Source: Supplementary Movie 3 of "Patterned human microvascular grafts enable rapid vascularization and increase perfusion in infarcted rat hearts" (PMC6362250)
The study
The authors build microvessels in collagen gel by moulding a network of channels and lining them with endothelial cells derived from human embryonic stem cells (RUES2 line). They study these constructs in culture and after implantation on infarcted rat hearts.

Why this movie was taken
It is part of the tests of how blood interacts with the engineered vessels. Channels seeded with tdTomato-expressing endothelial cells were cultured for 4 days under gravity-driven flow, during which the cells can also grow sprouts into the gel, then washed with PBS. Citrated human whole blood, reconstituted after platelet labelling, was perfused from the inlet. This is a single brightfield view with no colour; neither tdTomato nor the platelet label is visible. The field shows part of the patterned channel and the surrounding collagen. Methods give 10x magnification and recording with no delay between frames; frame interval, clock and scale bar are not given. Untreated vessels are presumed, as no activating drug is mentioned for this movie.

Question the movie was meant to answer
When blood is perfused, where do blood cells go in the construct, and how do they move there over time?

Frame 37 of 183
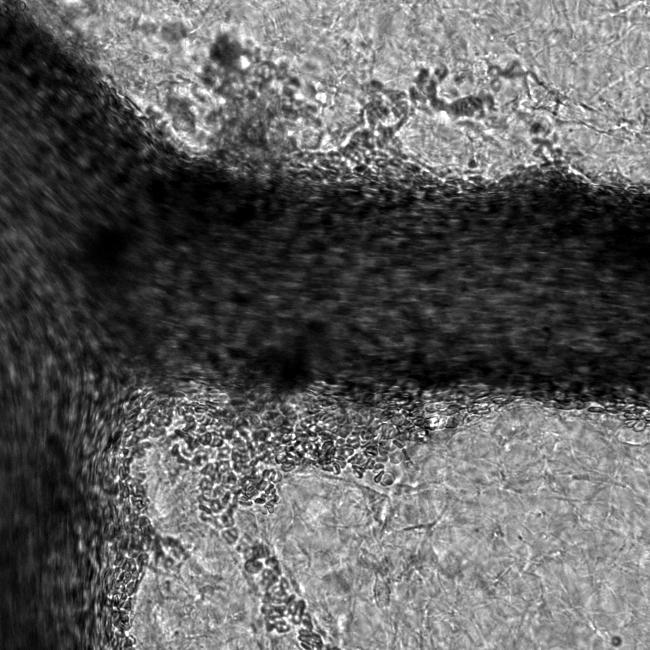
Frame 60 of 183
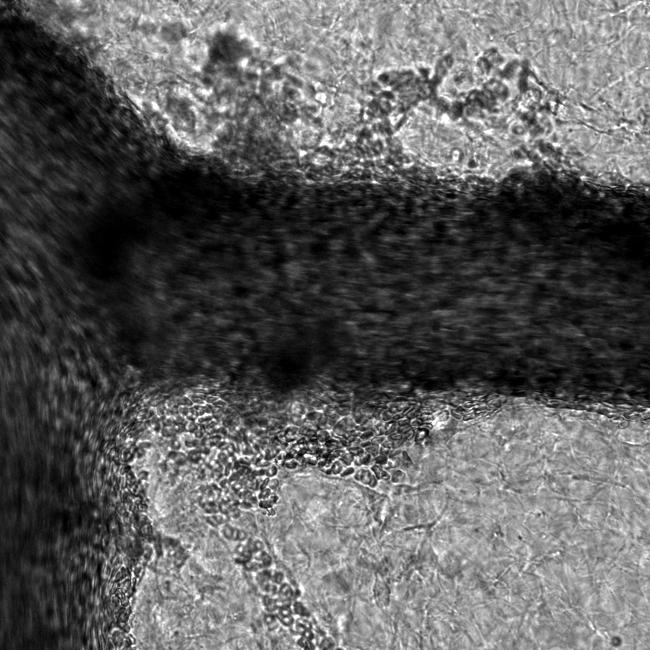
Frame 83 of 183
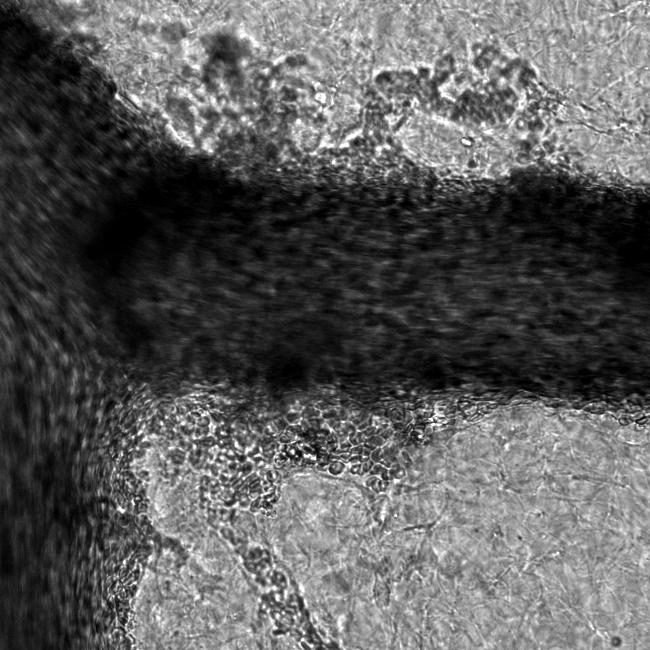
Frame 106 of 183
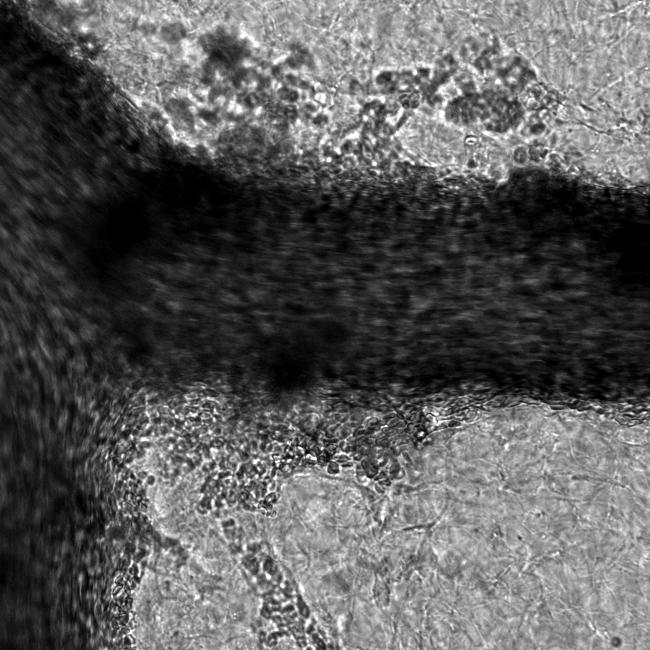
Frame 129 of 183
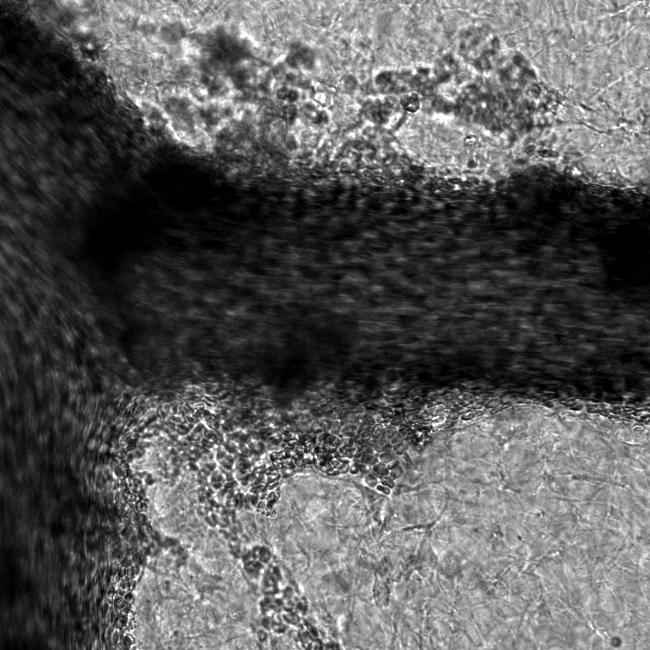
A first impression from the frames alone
Two dead-end side paths appear to join and become a bypass loop running in the channel's direction. Frames: red cells first enter both limbs. The dome limb fills inward, then stalls. After the inner gap closes (about frames 93-100), cells in that limb drift back toward the dome mouth while cells keep entering by the angular outline, and the dome limb is densely filled by frame 175. Established knowledge: two openings on one channel see a small pressure drop, so a patent loop should flow from the upstream mouth to the downstream mouth. Inference: each limb first filled as fluid left it, by seepage into gel or displacement of residual buffer, and became a through-flowing loop only once a continuous path for cells existed. If the loop is lined by endothelium, this would be live functional joining of sprouts. The notes report the reversal but do not link it to the pressure drop between the mouths.

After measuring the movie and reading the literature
Side loop fills from both ends, then reverses
In one loop beside a lab-grown vessel, red cells entered from both openings, stalled in the downstream arm, then turned and moved out; platelets in what appears to be the same loop in a second movie move the same way, so it probably carries through-flow, but why the flow turned is untested.

Untested first: no data here show pressure, depth, endothelial lining, frame interval or a response to reversed flow, so the cause of what follows is inference. It concerns one loop in one device.

When blood first fills the vessel, an arch-shaped side path around a gel island behaves like two blind sprouts. Cells enter the upstream limb at about frames 20-27 and the downstream (dome) limb at about frame 30, both inward. The dome limb slows from 2.2 px/frame inward (frames 41-50) to zero (71-80), creeps inward once more, turns at frame 92 and drifts outward at 0.15-0.5 px/frame to the end. Block matching agrees, with some zero intervals. Gel reads 0.03 px/frame or less. Two of two readable comparison sites, the spur and the upper-left cluster, stall without reversing.

Supplementary Movie 6, labelled platelets, very probably shows the same field shifted by about 34 px (r = 0.42). Dome-limb platelets go outward in 6 of 6 tracks, and 5/5 to 7/7 over 12 tracking settings. Outline-limb tracks go inward 2 of 2, but at loose settings 5-6 of 9. No single platelet was tracked across the whole arch; two streaks vanish behind an immobile clump and two appear beyond it two frames later, so transit is likely but inferred. One track turned into the spur. Left-to-right channel flow comes from the first blood tongue and near-wall vectors, and fits the inlet arrows of Supplementary Fig. 6 in sister devices.

The reader's 'joining' is weaker. Outward motion is present by frame 96, while the gap darkens mainly over frames 95-110 and pockets last longer. The turn therefore comes no later than visible closure. Coupling across the gap before closure (r = 0.55, p = 0.02) is suggestive, uncorrected, and absent for the farther segment. Endothelial fusion takes hours (established knowledge) and none is visible.

My explanation, about 65%: a side loop already open to fluid, whose limbs first filled because fluid leaked away; as the leak fell, the pressure drop between the mouths prevailed. A yielding plug is the main rival (15%), as the path speeds up together at frames 92-108.

The paper says Movie 3 cells stop in sprouts presumed dead-ended, and shows bridges in Movie 4. Figs 2 and 3 and Supplementary Figs 5 and 6 show no such reversal. Nearest outside work is flow rerouting after sprout connection in zebrafish (PMC3795766). What is left is modest: one loop that looked like two dead ends and then flowed one way.

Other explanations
1. A soft plug or cell process yields near frame 92, opening the loop: about 15%. For: the path speeds up together at frames 92-108. Against: no clearing object seen.
2. Live functional joining of endothelium at frames 93-100 (reader's strong form): about 5%. For: rough coincidence with gap closure. Against: motion turns no later than visible closure; no structural change seen. Endothelium is not visible, so untested directly.
3. Packed column shoves dome cells out without lasting through-flow: about 7%. For: packing darkens the limb. Against: outward motion lasts about 90 frames; Movie 6 platelets go out.
4. Local or global pressure change: about 5%. Against global: 2 of 2 readable sites do not reverse. Local change not excluded.
5. Limbs cross at different depths: about 3%. Against: neck-to-mouth platelet paths. No optical sections, so not excluded; 0 whole-arch tracks.
6. Drift, focus or splicing: <1%.

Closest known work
Nearest opened: PMC6362250 (source). Same: sprout bridges pass red cells, dead-end sprouts stall. Differs: no two-ended filling then reversal described.
PMC3795766 (passages): zebrafish eye; on sprout connection red cells enter and flow is rerouted over hours. Same: connection redirects flow. Differs: true joining in vivo; no two-limb inflow then reversal in passages.
PMC6045577 (passages): sprouts fuse and become perfused over days in mouse cornea; no reversal in passages.
PMC8669669 (passages): preferential flow paths emerge around tissue islands over hours; no reversal in passages.
Abstract openings only: PMC4457864, PMC4539440 (models, flow starts in closed loops), PMC7571285 (red cell distribution in microfluidic networks).
Left as new: the order inflow from both ends, stall, reversal in one loop during first filling.

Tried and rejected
Results against or unhelpful: advected tracers mostly did not reach the mouth (0-13 of 60), which I attribute to slow near-wall flow estimates and static regions but did not prove. No platelet tracked across the whole arch, 0 in 12 settings. Coupling of the dome limb with the farther outline segment is not significant in any window (p 0.07-0.33), and the early window is opposite in sign (-0.43). Loose platelet tracking gave 3-4 of 9 outline tracks going the wrong way. Lower-tube control unreadable. Movie 6 registration is a broad peak, r 0.42 against 0.22 unshifted. Movie 4 far arc almost still. Movie 2 viewed, no loop tracked; Movie 5 viewed. Nine searches found no direct match.

